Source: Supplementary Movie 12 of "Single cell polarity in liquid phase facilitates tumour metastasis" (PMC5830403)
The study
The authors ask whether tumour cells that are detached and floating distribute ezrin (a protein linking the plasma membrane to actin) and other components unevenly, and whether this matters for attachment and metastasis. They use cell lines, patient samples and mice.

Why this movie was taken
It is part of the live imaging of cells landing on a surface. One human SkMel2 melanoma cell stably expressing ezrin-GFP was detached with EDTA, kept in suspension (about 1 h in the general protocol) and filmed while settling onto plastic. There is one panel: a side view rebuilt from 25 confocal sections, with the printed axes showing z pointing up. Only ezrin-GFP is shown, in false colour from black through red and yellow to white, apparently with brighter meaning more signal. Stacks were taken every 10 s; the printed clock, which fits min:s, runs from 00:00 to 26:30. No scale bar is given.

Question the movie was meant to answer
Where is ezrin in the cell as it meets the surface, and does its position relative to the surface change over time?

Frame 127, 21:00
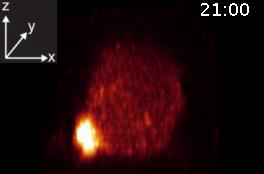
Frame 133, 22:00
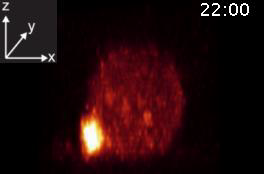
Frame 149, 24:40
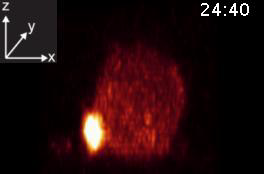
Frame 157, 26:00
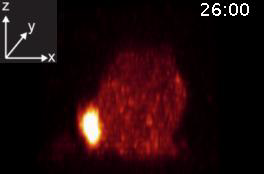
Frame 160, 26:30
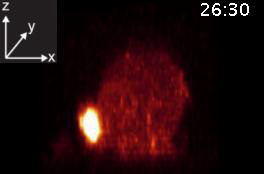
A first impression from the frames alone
The ezrin pole turns steadily upward while a foot forms on the opposite side of the base. Seen: earlier swings of the cap reversed, but from about 23:00 it turns away from the plastic without returning. By 26:30 its lower end is clearly above the base. The far side of the base had been advancing since about 20:20, and by about 25:20 it carries a foot under a concave waist. Established: spreading cells generate cortical tension and flow. Inference: adhesion opposite the pole may rotate the cell or its cortex and lift the pole, a handover from pole-side landing to spreading elsewhere. A passive roll would not itself produce the concave foot, but the two events could be coincidental.

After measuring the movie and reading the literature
Ezrin pole begins lifting as cell spreads
Near the end of this one-cell movie the bright ezrin patch starts to rise off the plastic, as the authors already report for such cells, while the base edge opposite it widens; whether the widening lifts the patch is untested, and the two comparable cells do not show one consistent order.

The causal claim needs tests this movie cannot give: an adhesion marker, a blocked foot, and many cells. None was available, so the handover from pole-side landing to an opposite foot remains untested.

What is seen is one cell. Its ezrin pole stays low on one flank for over 20 minutes, at about 20 px above the base with reversible excursions to 28 px. From about 23:00 it rises to 34 px, and its angle below horizontal falls from about 34 to 18 degrees. The base barely moves, so drift does not explain it. The pole is still only a third of the way up the cell, and the movie ends four frames after the last 4-px step; 'without returning' is barely tested.

The opposite base edge widens by about 20 px, and an undercut appears at about 25:10 and clearly from 26:00. The low edge had begun to advance before the rise, which favours the first reader, but part of that was displacement of the whole body, and a similar slow advance earlier lifted nothing. The undercut itself came after the rise began. Faint material also lies on the pole's own side from about 14:40; it could be a lamella, a neighbour or debris.

Two other polarised cells were filmed from the side, and the pole rises in both. In Movie 13 the opposite edge extended about ten minutes before the pole climbed. In Movie 14 the pole climbed with no clear foot on view, and an obvious foot then grew on the pole side. A dim neighbour makes the opposite edge in Movie 14 unreliable, so a faint foot there is not excluded. Clear foot-first order is thus 1 of 2.

Rolling versus sliding is open. Body texture fitted almost no rotation during the rise and artificial rotations were recovered, but the cortical rim was ambiguous and another interval fitted 16 degrees with little pole movement.

The pole's departure from the substrate is the paper's own result: counted in Fig. 5a-c, plotted for other cells in Fig. 5e, drawn in Fig. 10f before the flattened stage, and attributed in the text to Movies 12-14. Fig. 9c,d and Supplementary Fig. 7 do not address the foot. A distal actin- and moesin-rich bud in spreading cells was already known. Only the order of widening and rise is left, and three cells do not settle it.

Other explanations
1. Rigid roll of the cell (about 25%, alone or mixed). For: non-pole centroid moved about 7 px right; one other interval (frames 118-122 to 130-134) fitted +16 degrees although the pole angle changed only 3; the cortical-rim fit was ambiguous, best at +12. Against: full-body texture over the rise fitted best at 0 to -4 degrees (r 0.52) against 0.35 at -16, the sense and size needed; injected +/-16 degrees was recovered within one 4-degree step. A static display pattern was present outside the cell. A hint only.
2. Opposite foot pulls the pole up (about 10% as the cause): order fits Movie 13, not the undercut in Movie 12, and is unclear in Movie 14.
3. Movement in y or slow stacks (about 15% contribution): no top view, not excluded.
4. Focus or stage drift: rejected; the base stayed at about 157-160 px while the pole rose about 13 px.
5. Pole-side faint material is a neighbour or debris, not a lamella (about 40%): not excluded.

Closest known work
PMC5830403 (source, opened): nearest; same line and same reorientation, counted and plotted; differs in not describing the basal foot or its order. PMC3426669 (opened, passages): actin- and moesin-rich apical bud at the top of spreading endothelial and other cells, fixed views; a distal ERM cap is the same, but it forms during attachment instead of moving from a preformed pole. It cites Estecha et al. 2009 (melanoma, moesin), which I could not find or open. PMC5703611 and PMC3619129: seen in searches, not opened, loosely related. Left as new: only the order of basal widening and pole rise, which these cells do not settle.

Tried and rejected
Drift (base tracked; rejected). Duplicate frames (none). Pole intensity (saturated). Internal spot as roll landmark (too central) and upper-right ridge (maximum jumps). Texture rotation: injected angles recovered, but other intervals and the rim disagreed, so not proof. First segmentation of Movies 13/14 caught overlays and failed; replaced by a check, and a check added a low-threshold check on both sides. A check showed that my earlier 'no foot' in Movie 14 holds only for a clear foot; the opposite edge is contaminated, so I narrowed that claim.

